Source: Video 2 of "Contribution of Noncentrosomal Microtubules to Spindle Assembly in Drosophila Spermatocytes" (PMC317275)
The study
The authors film living primary spermatocytes of the fruit fly as they go through meiosis I, and ask where the microtubules that build the division spindle come from. They compare control cells with asp mutant cells and with wild-type cells treated with the microtubule-depolymerising drug colcemid.

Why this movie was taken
It is the control, with no asp mutation and no colcemid, against which the other two conditions are compared. The cells express GFP fused to alpha-tubulin from a transgene under the polyubiquitin promoter, so brightness reports tubulin, both in microtubules and unassembled. Chromosomes and membranes are not labelled. It is a single greyscale panel of time-lapse confocal fluorescence, 29 frames, centred on one cell, with parts of neighbouring objects at the edges. No clock or scale bar is visible in the two frames supplied. The methods give intervals of 15–30 s for most recordings, but the spacing of these movie frames is not stated. The paper counts time from nuclear envelope breakdown.

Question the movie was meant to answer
How are microtubules distributed and organised over time in an unperturbed spermatocyte during meiosis I?

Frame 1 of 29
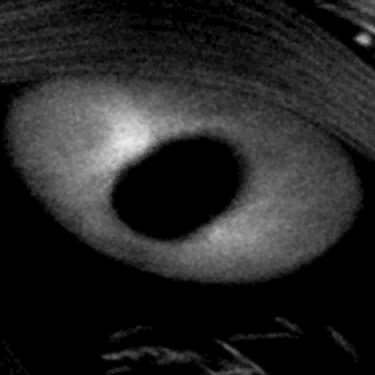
This is a primary spermatocyte, the large male germ cell that separates its homologous chromosomes in meiosis I. To do so, it must turn a pool of tubulin dimers into a bipolar spindle. Centrosomes are the best-known microtubule nucleators in such cells, each organising a radial aster. In other systems, microtubules also assemble around chromosomes, without centrosomes. This control recording shows where and when microtubules appear when both centrosomes and tubulin polymerisation are undisturbed.

The cell is still before nuclear envelope breakdown. GFP-tubulin fills the cytoplasm but is sharply excluded from the large oval nucleus, so the envelope is still a working barrier to tubulin; the bivalents inside are unlabelled. Tubulin is concentrated in two patches against nearly opposite sides of the nucleus. These are most likely the asters of two centrosome pairs that have already separated, which places the cell in late prophase I. The nuclear surface looks flattened beside each patch, perhaps because the asters press on it. One aster is brighter, but it may simply lie closer to the focal plane. The diffuse signal elsewhere is probably mostly unassembled tubulin, with microtubules too fine to resolve. The fibrous neighbour is probably a bundle of elongating spermatid tails, rich in stable microtubules.

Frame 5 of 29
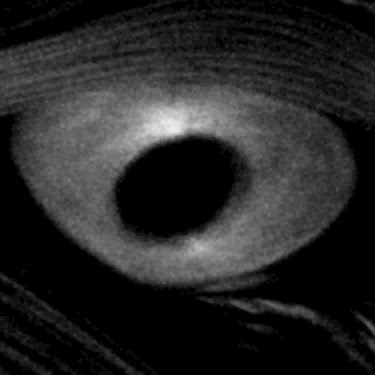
The spermatocyte is still in late prophase, and its two asters are shifting around an intact nucleus. Both travel the same way around it, the brighter one about twice as far and mainly in the second half of the interval, so the line joining them swings by roughly 32° and now lies across the cell's long axis. The nucleus keeps the tilt of its own long axis, and the cell's outline if anything tilts slightly the opposite way, so simple turning of the whole cell in the plane does not explain this. Forces on astral microtubules, probably from dynein at the nuclear envelope or cell cortex, could move the asters; a tilt of the nucleus and asters through the focal plane could contribute.

The nucleus stays as oval as before, but the flat face beside the fainter aster has bulged out, while the face beside the brighter aster is still nearly flat although that aster has moved. This fits the idea that the asters press on the envelope, but does not prove it. Tubulin remains shut out of the nucleus, so any microtubule growth near the chromosomes is still confined to the cytoplasmic side of the envelope.

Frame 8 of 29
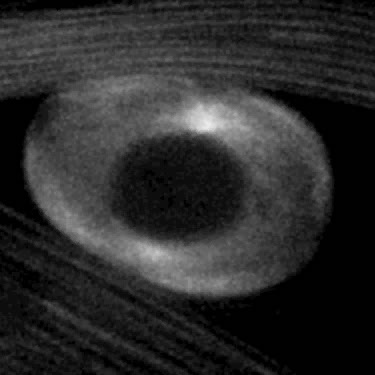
The spermatocyte's nucleus is beginning to let tubulin in, the first sign of nuclear envelope breakdown. The nucleus excludes GFP-tubulin until the last step of this interval, then gains a faint, fairly even haze and a softer edge. Because the space outside the cell stays dark, a brightness change alone is unlikely. The signal remains well below cytoplasmic levels and shows no filaments, so it is probably unassembled tubulin leaking through a newly permeable envelope, perhaps as nuclear pores disassemble. In other studies of fly spermatocytes, membranes persist around the spindle region, so permeability need not mean the envelope has gone.

Both asters stay on opposite sides of the nucleus, while the line joining them turns steadily by another 30–35°. This time the nucleus and cell outline turn the same way, so rotation of the whole cell could account for much of it. The cell also becomes shorter and rounder, probably through the cortical stiffening typical of division, although shifting neighbours may contribute.

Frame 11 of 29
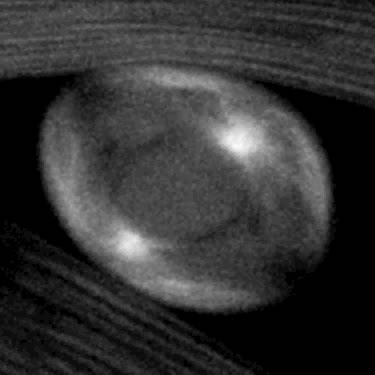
The nucleus loses its barrier to tubulin during this interval, marking functional nuclear envelope breakdown. GFP-tubulin enters most sharply in the first step, then more slowly, until the nuclear space matches or slightly exceeds the cytoplasm flanking it. The signal is even and free of filaments, so it is probably mostly soluble dimer. Organelle-free space could hold more dimer than crowded cytoplasm; in C. elegans oocytes, soluble tubulin also concentrates in the nuclear volume at this stage (PMC11222656). Thin dark arcs now flank the former nucleus, running roughly along the line between the asters. These are probably tubulin-excluding membranes, suggesting that the envelope has become leaky without fully dispersing, as known for this cell type (PMC4042853).

The initially fainter aster gains about a quarter in brightness over its surroundings, as expected if its centrosome nucleates more microtubules on entering division, though focus may contribute; the other is too close to the display maximum to judge. They remain the only clear microtubule foci. Tubulin-rich crescents also become distinct beneath the cortex, with darker zones between them, so the cytoplasm is being sorted as well, perhaps by astral microtubules and the organelles they exclude. The aster axis turns another 25° or so with little change in separation; the pattern at the cell edge turns the same way about half as far, so whole-cell rotation explains only part of it.

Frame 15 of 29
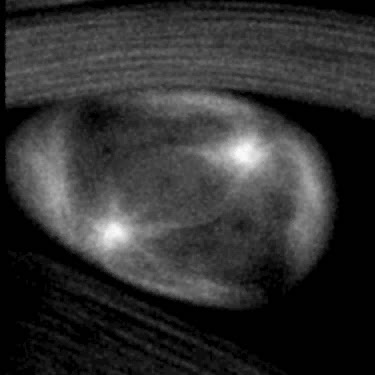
The spermatocyte's asters now send visible microtubule bundles around the edge of the former nucleus, the first recognisable outline of a spindle. The initially fainter aster shows a spike toward the nuclear space partway through. By the last step it has several distinct rays, and the other aster also extends bundles inward. The longest curve along the boundary where dark arcs lay, so remnant membranes may be guiding or confining them. Their continuity with the asters favours centrosomal growth, but nucleation at the membrane followed by linkage to the asters would look similar. A focus shift may make the late sharpening seem more abrupt.

The centre remains an even haze, with no resolved microtubules marking the unlabelled bivalents. It now stands out against darker flanking cytoplasm, probably packed with organelles that exclude tubulin. Mitochondria are good candidates, since in fly spermatocytes they line up outside the membranes around the spindle (PMC8870657), whereas most endoplasmic reticulum gathers on the astral microtubules at the poles (PMC6713755).

The cell lengthens by about a tenth, mainly in the first step, while aster separation barely changes. Their axis turns about 11°, nearly all in the last step, when the pattern at the cell edge turns roughly half as far. Part of that turn is therefore probably the asters moving within the cell.

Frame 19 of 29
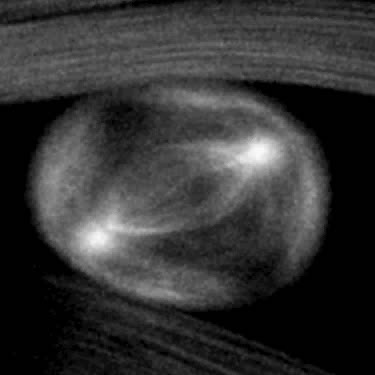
The spermatocyte is building a bipolar prometaphase spindle, with its microtubules increasingly concentrated between the two poles. Short rays lengthen and thicken into curved bundles. By the end, a nearly continuous bundle links the poles along one side of the former nucleus, a less complete one lines the other side, and fine fibres cross the once-even interior. A dark spot among them may be a bivalent excluding tubulin, but chromosomes are unlabelled.

Aster separation grows by about 20%, mostly after the first step, while the axis ends close to its starting angle. The cell becomes shorter and rounder, so whole-cell stretching cannot explain this. Sliding between opposing microtubules or cortical pulling on asters probably contributes.

The brightest bundle finally meets its pole just inside the aster's centre. Fibres that formed elsewhere and were then captured could produce that offset, but so could centrosomal fibres that detached or rose into focus, so their origin remains unresolved.

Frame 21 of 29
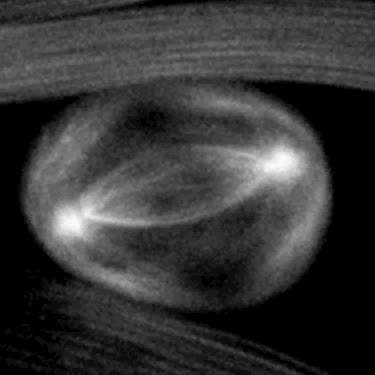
The spermatocyte's spindle is elongating and gathering its microtubules into a tapered, two-poled shape. The asters separate by another 20%, mostly in the first step, while the cell lengthens only about 3%. Sliding between opposing microtubules and cortical pulling remain plausible causes, though a tilted spindle levelling into the focal plane could account for part of the gain. The axis turns about 12°, and the tubulin pattern at the cell edge turns the same way nearly as far, so the cell is probably rotating again.

Bundles now outline both sides of the spindle, with thin fibres between them. At the initially fainter aster, several bundles converge on a common apex just inside the aster's centre, so the offset seen earlier affects more than one bundle. Motors or crosslinkers probably gather minus ends there. In other work, Asp binds minus ends, and asp mutant male meiotic cells have unfocused poles and detached centrosomes (PMC10047693). This geometry suggests that pole focusing is partly separable from the centrosome, but does not show where the fibres were nucleated.

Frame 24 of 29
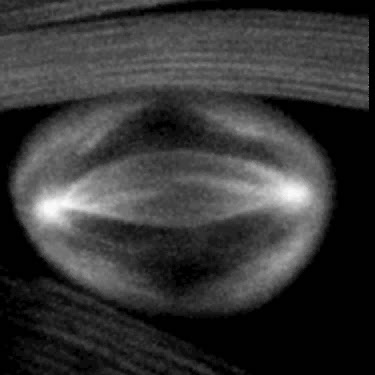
The spermatocyte now has a well-organised bipolar spindle, probably in late prometaphase or metaphase. Aster separation grows by about 12%, mostly in the first step, then nearly stops, while the cell lengthens about 5%. The asters now lie near opposite ends of the cell, so outward forces may be meeting resistance from the spindle or cortex.

Curved bundles enclose an interior with more fibres, including bundles running from each pole toward a dimmer middle. Some may be kinetochore fibres ending near the bivalents, but unlabelled chromosomes leave this unproven. At the initially fainter aster, the gap between fibre apex and centre varies, then closes in the last step. Motors or crosslinkers may have joined fibres to the centrosome, though a focus change could hide a remaining gap.

The axis turns another 12°, mainly in the last step, with the dark flanking zones turning the same way, so the spindle and surrounding cytoplasm probably rotate together. These zones, probably membranes or mitochondria, now border the spindle more symmetrically.

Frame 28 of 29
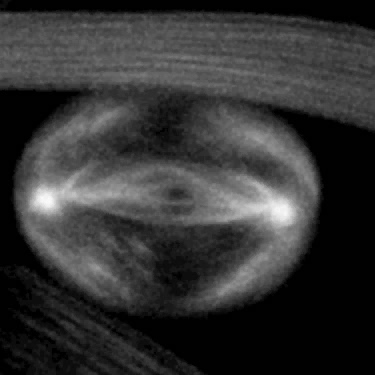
The spermatocyte holds a near steady-state bipolar spindle, most likely at metaphase I. The asters stop separating and end about 3% closer, while the cell shortens about 5% and the spindle narrows. Outward sliding and inward tension are probably near balance, although rounding or slight tilt could explain the small shortening. Pole separation gives no sign of anaphase B; separation of homologues cannot be judged directly.

Midway between the poles, a dark spot emerges and sharpens into two patches divided by a thin fibre. These are probably bivalents excluding tubulin, as chromosomes appear as dark ghosts in other spermatocytes with labelled tubulin (PMC4042853). Bundles converging on the middle from both poles fit kinetochore fibres, though both remain unproven without chromosome labelling. At the initially fainter aster, fibres again meet just inside the centre, most clearly partway through, so the closure noted earlier was not lasting.

Astral microtubules probably form the bands sweeping beneath the cortex toward the equator. Near the initially fainter pole, streaks also invade a dark flanking zone, suggesting microtubules now penetrate among its organelles. The axis rocks, netting only about 6°, and the pattern at the cell edge rocks with it, so the cell and spindle turn together.

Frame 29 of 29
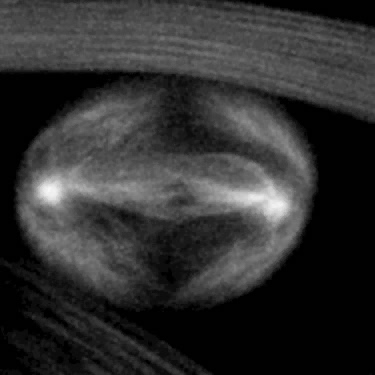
The spermatocyte ends the recording with its bipolar spindle still holding, most likely in metaphase I. The asters come about 4% closer while the cell shortens about 2%, and the axis barely turns, so there is still no pole separation to suggest anaphase B. Slight tilt could explain the small shortening.

From the initially brighter aster, a thick bundle now runs straight to the dim middle, while an outer bundle bows around it. This probably separates kinetochore fibres from peripheral, pole-to-pole microtubules, though chromosomes remain unlabelled. Both meet just inside that aster's centre. The paired dark patches blur and shift, and a spike at the other pole fades; a focus change could explain both. Streaked tubulin around that other pole spreads further into the dark zones on both sides of the spindle, probably astral microtubules reaching among the organelles there.

Over the movie, the asters are the first clear microtubule foci, and fibres appear around and then within the nuclear space after its barrier fails. With active centrosomes throughout, this control cannot separate centrosomal from non-centrosomal fibre origins; the asp and colcemid conditions may help.

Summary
A spermatocyte builds its meiosis I spindle by bringing tubulin, microtubule-nucleating centrosomes and motors together around the bivalents. Times are frame numbers, as spacing is unknown. In frames 1–5, two separated asters sit against a nucleus that excludes GFP-tubulin. By frame 8 a faint haze enters, and by frame 11 the nuclear space matches the flanking cytoplasm, marking functional envelope breakdown. Over the same frames the initially fainter aster brightens, as expected if nucleation increases, and tubulin-rich crescents form beneath the cortex. By frame 15, bundles extend along the nuclear boundary; by frame 19 they nearly link the poles, with fibres inside. From frame 8 to 24, aster separation grows about 70%, probably through sliding or cortical pulling. It shortens about 6% by frame 29, so the spindle is most likely in metaphase I; anaphase is not seen. Paired dark patches midway are probably bivalents excluding tubulin.

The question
The movie answers partly. It clearly shows overall distribution: two perinuclear asters with diffuse cytoplasmic tubulin (frame 1), tubulin entering the nucleus (frames 8–11), bundles along the nuclear boundary (frame 15), an interior fibre array (frame 19), and a tapered bipolar spindle with asters and tubulin-poor flanks (frames 24–29). Asters are the first distinct foci, and no separate focus appears near the presumed bivalents. Where the spindle fibres are nucleated stays unresolved: fibres beginning just inside an aster (frames 19–21) fit capture of fibres formed elsewhere, detachment or a focus change. The companion asp and colcemid recordings show fibres arising inside the nuclear space away from both asters and forming a bipolar array, so these cells can make non-centrosomal microtubules; in this control, they would be hard to tell from astral ones. Kinetochore fibres are likely but unproven, and anaphase and telophase are missing.

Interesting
1. Bundles converge just inside the aster centre, at the initially fainter pole in frames 19–21 and again in frame 26, and clearly at the other in frame 29. Pole focusing may be partly separable from centrosome attachment. Moderate confidence, since focus could mimic it. Test: z-stacks with centrosome and Asp markers, plus laser ablation of a centrosome.

2. The first long bundles follow the former nuclear boundary, where dark arcs appeared by frame 11. In fly spermatocytes the envelope opens mainly at the poles and persists around the spindle (PMC5004606), and a role for it in nucleation has been proposed (PMC8870657). Remnant membranes may guide, confine or nucleate microtubules. The association is fairly secure, the cause speculative here. Test: image membrane and EB1 markers together, tracking plus-end direction, then perturb the membranes.

3. The aster axis turns about 140° from frame 1 to 29, ending near the cell's long axis. In frames 1–5 the asters move about 32° around a nucleus that does not turn; from frame 8 on, the cortical pattern turns about 40° of the axis's 70°. Whole-cell rotation therefore explains only part; cortical or envelope dynein may add to it. The turn is secure, the mechanism uncertain. Test: three-dimensional tracking against fixed cortical marks, with and without dynein inhibition.

